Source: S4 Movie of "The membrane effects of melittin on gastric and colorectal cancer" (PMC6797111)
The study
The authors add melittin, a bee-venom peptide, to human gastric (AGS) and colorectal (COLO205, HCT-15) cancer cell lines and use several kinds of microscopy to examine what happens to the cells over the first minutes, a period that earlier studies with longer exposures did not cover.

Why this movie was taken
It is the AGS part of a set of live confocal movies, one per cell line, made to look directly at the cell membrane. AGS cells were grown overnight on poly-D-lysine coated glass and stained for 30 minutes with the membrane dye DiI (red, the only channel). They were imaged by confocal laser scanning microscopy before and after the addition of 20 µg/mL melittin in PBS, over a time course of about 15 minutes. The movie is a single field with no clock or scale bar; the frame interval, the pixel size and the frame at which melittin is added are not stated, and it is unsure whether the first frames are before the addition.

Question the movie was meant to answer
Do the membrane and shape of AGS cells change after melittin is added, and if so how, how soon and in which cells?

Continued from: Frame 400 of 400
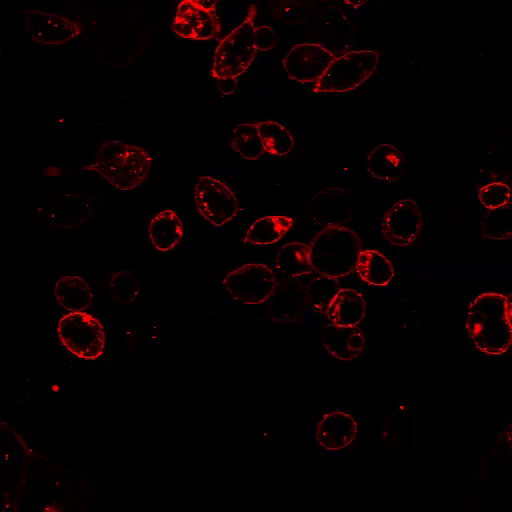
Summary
AGS cells depend on a plasma membrane tethered to cortical actin to control ions, water and shape. Melittin is known from other work to insert into bilayers and open pores [PMC3705284], so leakage could swell cells or lift membrane off the cortex as blebs. The movie has no clock, so timing is given by frame.

DiI-labelled rims stayed continuous in most cells, and none visibly ruptured. At frame 6 the whole field jolted and the section shifted, probably when melittin was added; focus then recovered slowly. From about frame 12 to 35, many cells swelled one after another, each widening by very roughly 5 to 17% while its rim dimmed, then holding its new size. Others followed singly: the lowest isolated cell (70–79), the cell above the large sphere (from about 90), the bright lower-left cell (152–178), a right-edge cell (202–252) and a low cluster cell (388–400). The left teardrop grew a shoulder bleb between about frames 72 and 180, which then slowly receded. The spindle cell near the top blebbed at its lower end from about frame 308 and on its flank from about 350. The large sphere, the lemon's round partner and the small round cell to the left barely changed.

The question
Yes, membrane and shape change, mainly as single-cell swelling and, in at least two cells, blebbing. Swelling is the better reading than a focus shift because cells step at different frames while neighbours in the same section stay constant; local changes of cell height are not excluded. If frame 6 marks the addition and the 400 frames cover about 15 minutes evenly, the first cells swell within about half a minute, others up to the end, and the spindle blebs after about 11 minutes. The authors' bright-field AGS movie shows the same sequence more strongly, with blebs on nearly all cells soon after a disturbance. No untreated control is included, so melittin as the cause is likely rather than proven.

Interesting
First, neighbouring cells respond minutes apart or not at all, on that same time estimate (frames 12–400). Confidence in the staggering is high; its cause is unknown. Melittin binding, pore number or volume regulation may differ between cells. Fluorescent melittin with a cell-impermeant dye and volume imaging would test this.

Second, the spindle's first bleb peaks near frame 366 and shrinks while the second, begun near 350, grows. Shared cytosol may move between them, or cortical actin may retract the older one. Blebbing is very probable; this coupling is a guess. On the same time estimate, the first bleb fills for about two minutes, slower than the 10–30 s given for ordinary blebs [PMC4632591]. Z-stacks with a cytosolic dye and an actin reporter would test it.

Third, the teardrop's bleb grew while its process widened into a hollow paddle and then shrank to a small remnant (frames 67–185). Cortical weakening and rising pressure could link the two, but the neck may only have left the section. Confidence is moderate for the bleb and low for the link. Volumetric imaging, and photobleaching cytosolic dye in the tip, would show whether it stays connected.

